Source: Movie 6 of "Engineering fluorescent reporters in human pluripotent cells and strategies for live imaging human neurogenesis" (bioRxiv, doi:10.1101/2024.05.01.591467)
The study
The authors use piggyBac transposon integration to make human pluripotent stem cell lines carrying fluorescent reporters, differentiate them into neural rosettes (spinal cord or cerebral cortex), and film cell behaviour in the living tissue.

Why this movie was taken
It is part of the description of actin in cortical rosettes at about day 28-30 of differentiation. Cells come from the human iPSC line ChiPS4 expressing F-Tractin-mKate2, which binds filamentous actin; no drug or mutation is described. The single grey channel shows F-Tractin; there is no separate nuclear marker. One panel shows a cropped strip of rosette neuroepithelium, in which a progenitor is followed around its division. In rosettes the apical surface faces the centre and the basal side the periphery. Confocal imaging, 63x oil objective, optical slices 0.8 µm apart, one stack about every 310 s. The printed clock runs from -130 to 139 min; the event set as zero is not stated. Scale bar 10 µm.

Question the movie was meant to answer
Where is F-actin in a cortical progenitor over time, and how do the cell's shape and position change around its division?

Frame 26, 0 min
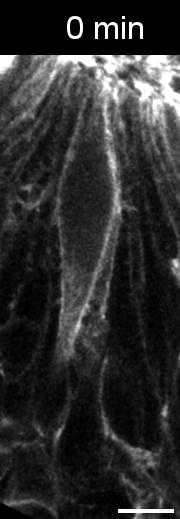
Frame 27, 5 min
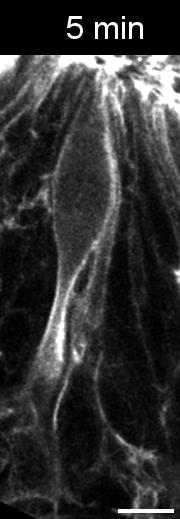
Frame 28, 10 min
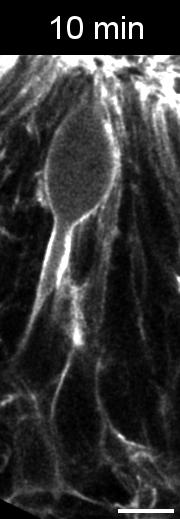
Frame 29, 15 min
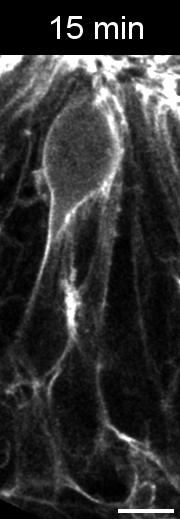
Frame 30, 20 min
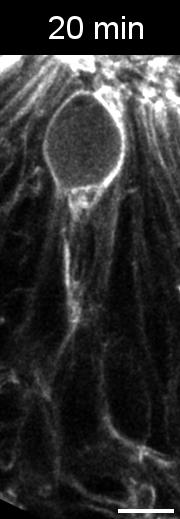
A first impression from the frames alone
A dense F-actin flank travels apically with the neck as the basal process empties into the rounding body. Frames: at 0 min a wide grey basal taper lies beneath the body. At 5 min one flank brightens over about 8 µm. By 10 min the neck and the dense flank both lie about 10 µm nearer the apical surface. By 15 min the dense part is a short segment on the body's taper and only a thread remains. Knowledge: mitotic rounding is usually attributed to cortical tension and pressure over the whole body. Inference: a local, one-sided contraction may travel along the process and milk cytoplasm into the body. The emptying is secure. A moving contraction is not, because passive bunching of collapsing cortex would look similar.

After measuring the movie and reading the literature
Actin gathers as dividing cell's tail empties
In one filmed human cortical progenitor, actin brightens along both sides of the cell's outward tail just after its nuclear envelope breaks down, and the bright zone lies nearer the cell body as the tail thins; the paper already marks this, and mouse work already ties it to a myosin-dependent squeeze.

The deciding tests cannot be run on these files: there is no myosin, no volume, no perturbation, and one frame every 310 s. What follows is therefore what is seen, in few cells. The first reader proposed that a one-sided strip of F-actin travels up the basal process of a progenitor entering mitosis and pumps cytoplasm into the rounding body.

In Movie 6, one cell, the process narrows at a fixed level from 6.8 to 3.2 µm between 0 and 10 min and is a thread by 15 min (hand-anchored). Its edges brighten on both sides: right maximum 194 to 254, left 126 to 248. The right is brighter at 5 min, hence the one-sided impression. The bright zone, at least 11 µm long on each side, then lies nearer the body: left midpoint about 9 then 6 µm, right peak about 15 then 7, neck about 7 then 2.5. The control strip does not brighten and drift is under a pixel, but clipping and a possible slice change limit the distances.

Several measurements go against a special local contraction. Signal in the process rises only 21% as it narrows, as passive bunching would give. The right body edge and the interior brighten too; only the left cortex stays level, until 10 min.

Counting cells followed through mitotic entry, the basal process brightens near envelope breakdown in 2 of 3: Movie 6 and one Movie 4 cell. Movie 7 is bright at -5 min and not at 5-10 min. An apicalward shift is resolved in 1 of 3. In the Movie 4 cell the thread stays bright after rounding.

The source paper reports the event. Figure 4E carries arrows on this cell at 5' and 10', labelled F-Tractin-rich basal process, and the text says strong basal-cortex enrichment follows envelope breakdown and ceases with rounding. The nearest other paper, PMC5931692, reports in mouse cortex basal-pole F-actin at G2-M, then process thinning, then rounding, with phospho-myosin in the process and basal bouncing under blebbistatin, described as a squeeze from the basal pole. Cytoplasm streaming to the soma as the process thins is described in human radial glia (PMC5290330).

What is left as new is only whether the dense zone moves as a wave, and one cell over three frames cannot say. Imaging myosin and membrane every 10-20 s, with kymographs along the process, would. I judge the observation sound for this cell, already in the source paper, with a likely mechanism already known in mouse.

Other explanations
1. Passive bunching of a collapsing cortex with no new actin, about 25% as sole cause. For: in-plane signal changes by about +21% while width more than halves at y = 270. Against: mouse phospho-myosin and blebbistatin data. Clipping and a process thicker than the slice weaken the measurement both ways.
2. Cell-wide mitotic actin increase, with the process brightest because it is thin, about 5% alone. For: right body edge 148 to 198 and interior 17 to 58. Against: left body cortex level to 10 min.
3. Slice or focus change, about 5% alone. For: raised frame differences at frames 26-30. Against: steady control strip. It may affect the distances.
4. A neighbour's membrane, about 5%. Against: both bright edges are continuous with the body outline in frames 27-28. Not checked in 3D.

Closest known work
PMC5931692 (PLoS Biol 2018), opened in passages: nearest. Same sequence in mouse cortex: basal-pole F-actin at G2-M, then basal process thinning, then rounding; inverse thickness/F-actin graph; phospho-myosin; blebbistatin bouncing; soma 'squeezed from the basal pole'. Differs: mouse, Lifeact, 3D at 1 min, F-actin measured at one position; travel of the dense zone was not seen in the passages read. Left as new: only that possible travel, in one human cell.
PMC5290330 (human forebrain, Nat Commun 2017), opened in passages: basal process thins and retracts in NE cells, or thins 'as cytoplasmic contents stream to the soma' in radial glia. No actin measurement seen.
PMC2791877 (zebrafish retina, Cell 2009), opened in passages: actin and active myosin basal to nuclei; but actin 'distinctly absent from the basal process' in mitosis, which differs.
PMC7342018 (fly wing disc), opened in passages: Rok and Dia couple rounding to apical nuclear motion.
PMC11659106, opened in passages: cites actomyosin pushing/squeezing.
PMC2752599 and a guessed id, PMC6781432, could not be opened.

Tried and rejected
One-sidedness: rejected, left flank reaches 219-248. An 8 µm patch: rejected, at least 11 µm on each flank at 5 min. Counting pixels above 200: the count mixes in the separate spindle at 10-15 min, so its centroid (327, 267, 288) is not used; taken at face value it moves apically then back. Movie 4 travel: the maximum moves x = 221, 287, 313 at frames 20, 22, 23, but frame 21 is dim and sampling is about 7.5 min, so not counted. Movie 4 frames 182-189 were uninformative. Not done: scoring every mitosis in Movie 4.

